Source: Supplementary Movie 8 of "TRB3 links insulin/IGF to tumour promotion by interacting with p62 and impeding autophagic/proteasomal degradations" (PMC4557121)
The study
The authors study TRB3 and the autophagy receptor p62 in human cancer cells and in mice, and test a short p62-derived peptide linked to a cell-penetrating peptide (Pep2-A2).

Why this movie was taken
It is the control-peptide condition in a set of three live-cell movies (untreated, control peptide Pep2-con, Pep2-A2). HepG2 human liver cancer cells carry the mRFP-GFP-LC3 autophagy reporter and were treated with Pep2-con for 12 h according to the caption (the related figure legend says 24 h). GFP is lost in acidic compartments while mRFP persists, so the paper reads red-only spots as autophagolysosomes and red-plus-green (yellow) spots as autophagosomes. Single merged panel, live confocal imaging. The methods give 5 s between images, so 24 frames would cover about 2 min if none were dropped; playback was set at 4 frames per second. No clock or scale bar is visible in the first and last frames.

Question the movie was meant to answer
In cells given the control peptide, how are red-only and red-plus-green LC3 spots distributed, in what proportions, and how do they behave over time?

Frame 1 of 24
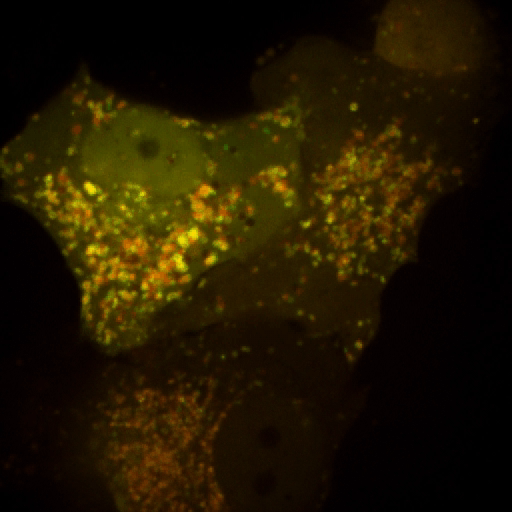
These HepG2 cells carry LC3, the ubiquitin-like protein that is attached to lipid on growing autophagosome membranes, fused to mRFP and GFP. A newly closed autophagosome is near neutral and keeps both signals; once it fuses with acidic lysosomes, GFP is quenched while mRFP persists, so red-only spots mark acidified compartments. p62 normally binds both ubiquitinated cargo and LC3, drawing cargo into this route. Pep2-con is the control for the p62-derived peptide, so the movie asks how the route looks, and how its vesicles behave, without the active sequence.

The cells already hold a large vesicle population, and nearly all of it still carries GFP. In the brightest cell, dual-positive spots, some large or clustered, lie among mRFP-dominant ones (more mRFP than GFP, rarely mRFP alone), concentrated on one side of the nucleus, probably where microtubules gather them near lysosomes. Unconjugated LC3 probably gives the diffuse cytosolic and nuclear signal, which spares the nucleolus. The dimmer neighbour has a similar mix. The lower cell's finer, crowded puncta have the lowest GFP share, about 0.39 of the combined signal against 0.47 in the brightest cell. Partial quenching could explain that, but so could this cell's dim reporter, and its spots are not GFP-free. Expression differs greatly between cells, so the bright cell's large dual-positive bodies could include reporter aggregates or unresolved neighbouring vesicles. EGFP still glows at pH 6.0 to 6.5 (PMC4207750), so a dual-positive spot may already be mildly acidic.

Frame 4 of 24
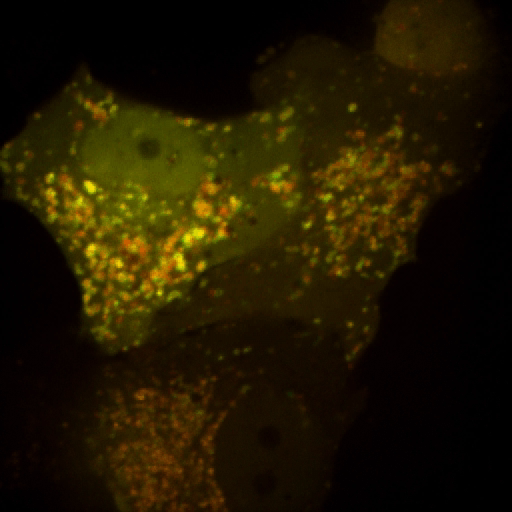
The vesicles are being moved and regrouped, with no clear shift in maturation stage, over what should be about 15 s. Behaviour depends on size and setting. In the brightest cell, the largest dual-positive bodies beside and below the nucleus barely move, one slightly smaller body near the cell edge shifts a short way, and the cluster toward the dimmer neighbour changes from an arc into a more compact group. Smaller spots in the thin outer cytoplasm change position between frames, probably carried by dynein and kinesin along microtubules, while crowding or tethering may hold the large bodies.

Brief GFP-only spots, some beside an mRFP-only partner, probably come from fast vesicles moving between channel exposures, so a single-frame colour is unreliable for mobile spots.

The lower cell stays mostly mRFP-dominant, and no followable spot clearly loses GFP. In other cells, compartments that have already fused with lysosomes can still read as neutral, as expected if acidification lags behind fusion (PMC8732932), so this short stability does not show that flux is blocked.

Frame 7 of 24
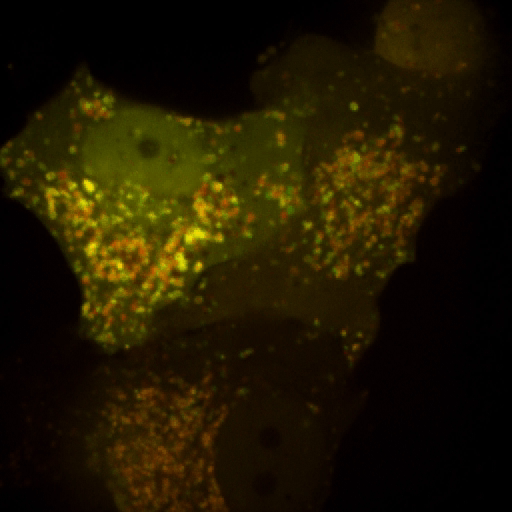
The vesicle groups in the brightest cell are loosening, so the compaction of the cluster toward the dimmer neighbour was temporary. That cluster is tightest early in this interval, then spreads into separate mRFP-dominant and dual-positive spots within about 10 s. The group beside the nucleus also opens, leaving several spots in the clearer cytoplasm next to it. Its large, rounded mRFP-rich body now looks elongated and made of smaller spots, which favours neighbouring vesicles over one large autolysosome, although a focus shift could contribute. Short contacts followed by separation fit opposing dynein and kinesin pulling better than completed fusion, though motors are not labelled here.

GFP-only spots again appear where vesicles are rearranging, supporting movement between channel exposures as their source. The brightest dual-positive bodies hold both position and GFP, and the lower cell remains mRFP-dominant. Mixing therefore continues without a resolvable change in maturation stage, and close contact alone cannot be counted as fusion.

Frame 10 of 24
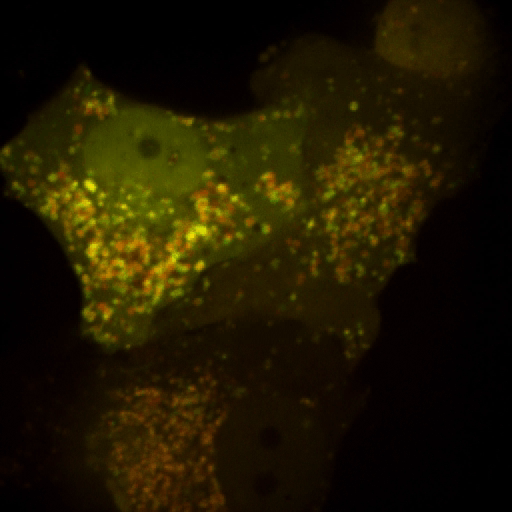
The vesicles keep regrouping, and the cluster toward the dimmer neighbour has now drawn together again after loosening. Its scattered spots gather within about 5 s around a dual-positive core, then extend into a short chain of mRFP-dominant and dual-positive spots. That reversibility again fits vesicles being pulled together and apart rather than fusing into one compartment. Between this cluster and the perinuclear group, an mRFP streak and a GFP-only spot appear briefly, probably vesicles moving during or between channel exposures.

Of the two large dual-positive bodies below the nucleus, the lower one loses its compact shape and merges visually into a line of vesicles; its bright area more than halves within about 10 s, so the bright bodies are not all as fixed as I suggested. Both labels dim together and its GFP share does not fall, so regrouping or a focus shift explains this better than GFP quenching. The upper one, the body at the nuclear edge and the smaller one near the cell edge all persist, and the lower cell stays mostly mRFP-dominant. Vesicle mobility is clear, but a maturation rate still cannot be read.

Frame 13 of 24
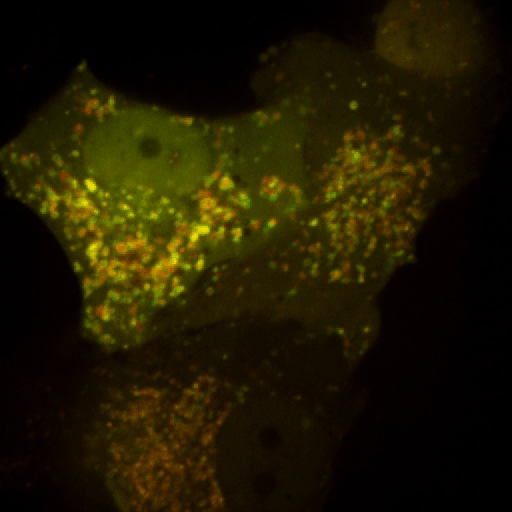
The vesicles continue to exchange neighbours without a visible shift in maturation stage. The chain toward the dimmer neighbour parts within about 5 s; most of its members then gather into a compact rosette of mRFP-dominant and dual-positive spots, leaving a few near the cell border. Individual spots remain distinguishable, so this is clustering, perhaps by tethering or converging transport, rather than demonstrated fusion.

Beside the nucleus, a dual-positive body becomes larger while its GFP share stays near 0.45, so it has probably gained or come to overlap a neighbour without changing in acidity. The rounded mRFP-rich body that had looked elongated is round again, another reversible change of shape. The upper bright body below the nucleus remains in place as two abutting lobes, suggesting docked vesicles or an aggregate. Round unlabelled gaps among the vesicles could be lipid droplets, common in HepG2 cells, or vacuoles; one beside the enlarging body begins to shift outward.

In the dimmer neighbour, vesicles now appear in short rows, possibly along microtubules, though focus may contribute. The lower cell stays mostly mRFP-dominant.

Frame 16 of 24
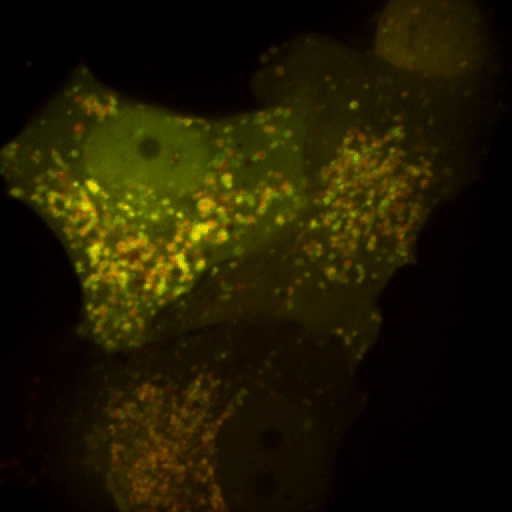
The vesicles are dispersing again, and the transport now reaches across both groups on the neighbour-facing side of the brightest cell. The rosette stretches into a slanting band within about 5 s, then breaks up. The perinuclear group loosens over the following steps, until a loose string of mRFP-dominant and dual-positive spots spans the cytoplasm between them. More spots also appear toward the upper cell edge. The rosette's members separate again, so they had not fused into one compartment.

Larger bodies hold their places: the rounded mRFP-rich body, the upper two-lobed body below the nucleus and the one beside the nucleus all keep GFP. The lower body, which had dissolved into a line of vesicles, regains its bright, now elongated outline at nearly the same place with GFP intact, so its earlier loss was regrouping or focus, not quenching.

A round unlabelled gap jumps almost a nucleolar width in about 5 s, away from the nearly stationary body beside it, and keeps its shape. This favours a real organelle, perhaps a lipid droplet, over empty space between vesicles.

GFP has by now risen by about a tenth since the first frame, in diffuse signal as well as vesicles and in every cell, so the rise is probably an imaging drift rather than less acidic vesicles. In the dimmer neighbour the short rows become less distinct, weakening my microtubule reading.

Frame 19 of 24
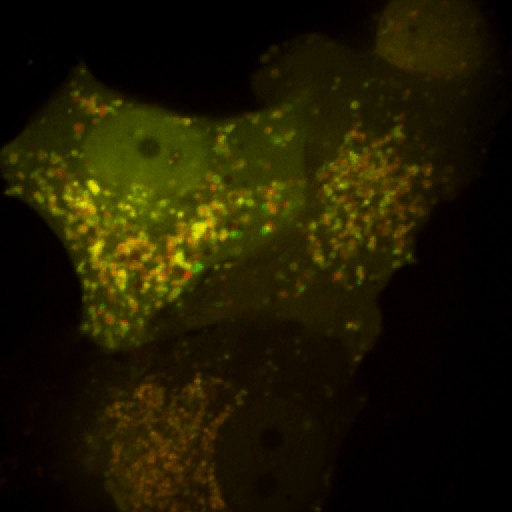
The vesicles keep moving, and the string that spanned the neighbour-facing cytoplasm comes apart. Within about 10 s its outer members bunch into a short row near the cell border; they then form a small, looser group there. The dual-positive body on that side of the nucleus also shifts and breaks up into smaller spots, and the rounded mRFP-rich body loses its outline among its neighbours. The two bright bodies below the nucleus are steadier: the upper keeps GFP and nearly its place, and the lower bends into an L shape that still carries GFP.

Along the lower edge of this cell, the smaller dual-positive body that had sat beside the lower one gives way to an adjacent GFP-only and mRFP-only pair. The GFP image lies close to the old site and the mRFP image farther along the edge, as expected if one vesicle departs between the two exposures. Another spot splits similarly near the border. This is the best support so far that moving vesicles leave separated images, rather than losing GFP.

The unlabelled gap that had left the perinuclear group drifts, then returns beside it within about 5 s, completing an out-and-back trip of roughly 30 s. That fits a transported organelle reversing direction. The lower cell remains mostly mRFP-dominant.

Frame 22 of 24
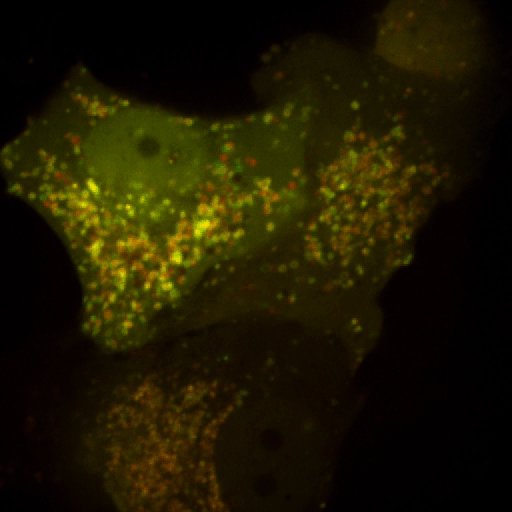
The vesicles near the dimmer neighbour keep converging and separating, and their brief colour changes now strengthen the case for movement rather than maturation. The loose group first joins a row extending from the perinuclear vesicles, then gathers as an mRFP-dominant patch beside a GFP-only spot. About 5 s later a branched cluster of largely dual-positive spots sits there instead. Quenching followed by such rapid recovery is unlikely, so vesicles moving between exposures, with some exchange of members, fit better. Likewise, the GFP-only and mRFP-only pair by the L-shaped lower body vanishes within one step, leaving dual-positive spots nearby and no spot at the old site, so that vesicle has probably moved on.

The upper body below the nucleus keeps GFP and only creeps toward the neighbour-facing side. The lower one draws in to a compact spot as a string of smaller vesicles parts from its foot, so the L shape was probably several vesicles side by side, though fusion or focus cannot be excluded.

The unlabelled gap near the nucleus persists as vesicles pass beside it, again suggesting an organelle. The lower cell stays mostly mRFP-dominant, and no lasting GFP loss is traceable.

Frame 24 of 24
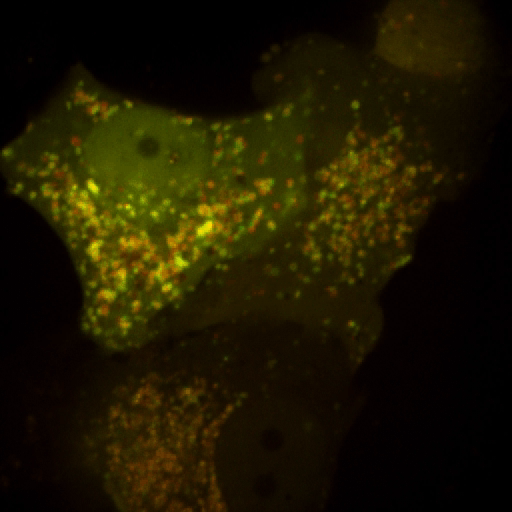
The vesicles keep regrouping to the end without a visible change in maturation stage. The branched cluster near the dimmer neighbour sheds its lower mRFP-dominant members within about 5 s, leaving a compact, largely dual-positive group linked to the perinuclear vesicles by a short row. A slanting mRFP-rich rod with GFP along one flank then appears below it, probably aligned or moving vesicles imaged at slightly different times. Beside the nucleus, separate GFP-only and mRFP-only spots give way to a loose, mostly dual-positive string, again favouring movement over quenching.

The upper body below the nucleus holds GFP; the lower one turns irregular and wedge-shaped, so its compact form was not a stable fusion product.

Over about 2 min, control-peptide cells show a mobile population that almost all keeps GFP: only about 3% of resolved spots in the brightest cell, and fewer in the other two, are close to mRFP alone. Most vesicles therefore read as autophagosomes or only mildly acidic compartments, and the lower cell's mRFP-dominant puncta are intermediate rather than clearly acidified. mRFP has faded by about a tenth in nucleus and vesicles alike, probably by bleaching, so small ratio changes say nothing about maturation. Few red-only spots fit slow acidification, but flux itself was not measured.

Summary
Autophagosomes carry LC3 on their membranes and deliver cargo to acidic lysosomes. In these HepG2 cells, the mRFP-GFP tag reads that step: dual-positive vesicles are taken as autophagosomes, red-only ones as acidified. Almost all vesicles here keep GFP. They crowd to one side of the nucleus in the brightest cell and mix with mRFP-dominant ones in its dimmer neighbour, whereas the lower cell's fine puncta have more mRFP than GFP without being GFP-free.

Over about 115 s (assuming 5 s per frame), the vesicles keep moving without a visible shift in stage. Near the dimmer neighbour, a cluster loosens by about 30 s, regathers by 45 s, forms a rosette at 60 s, spreads into a string by 75 s, bunches again near 90 s and ends as a compact group. This side of the bright cell is the most restless: its pattern is largely lost within 25 s, while the crowded pools of all three cells still keep about half of theirs. The reversibility fits transport with temporary contact, probably along microtubules, better than completed fusion. Large dual-positive bodies move little and keep GFP, although some break up or dissolve and re-form.

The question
The movie answers this for distribution, behaviour and, roughly, proportions. Frames 1 and 24 show dual-positive and mRFP-dominant spots intermixed, crowded beside the nucleus in the bright and lower cells; the neighbour's nucleus is not clear next to its crowd. Red-only spots are rare: about 3% of resolved spots in the bright cell, 1% in the neighbour and fewer in the lower cell had under a quarter of their signal from GFP. Even these are partly momentary, because a moving vesicle leaves separated GFP and mRFP images, as in frame 19; in the bright cell fewer than half were found again as such in the next frame. Frames 7, 13, 19 and 24 show repeated clustering and separation, with no traceable lasting GFP loss.

The same measure gives over half red-only spots in the Pep2-A2 companion movie and under 2% in the untreated one, so control-peptide cells resemble untreated cells. That fits most vesicles staying unacidified without the active peptide. In other work, TRB3 hinders p62 from binding LC3 and cargo, and suppresses flux (PMC11267363). But each movie shows only a few cells with unknown display scaling, dual-positive spots can be mildly acidic (PMC4207750), and flux was not measured. mRFP fading by about a tenth and a slow rise and fall of GFP affect diffuse signal and vesicles together, so they are probably imaging effects.

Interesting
First, the lower cell's fine vesicles have a GFP share near 0.38, against 0.48 in the bright cell, and less GFP than the neighbour's spots at equal mRFP. A dim untreated cell shows a similar low share, so the peptide need not be the cause. Reporter dose or lysosomal capacity could explain it. The difference is certain, its cause is not. Sorting cells by expression, then adding bafilomycin A1 and a lysosomal pH probe, would separate these.

Second, round unlabelled gaps persist and move among the vesicles. One leaves the perinuclear group at about 60 s and is back beside it at about 90 s, so it behaves like a transported organelle. Lipid droplets seem plausible, with moderate confidence, but vacuoles remain possible. BODIPY 493/503 would overlap GFP, so a far-red droplet dye plus a lysosome marker would be better.

Third, one or two small spots with both labels, beside a dark dot, stay fixed within the bright cell's nuclear outline throughout. They might be vesicles in a nuclear fold, or reporter inside the nucleus. I am confident that they persist, but not where they lie in depth. A z-stack with a lamin marker would decide.

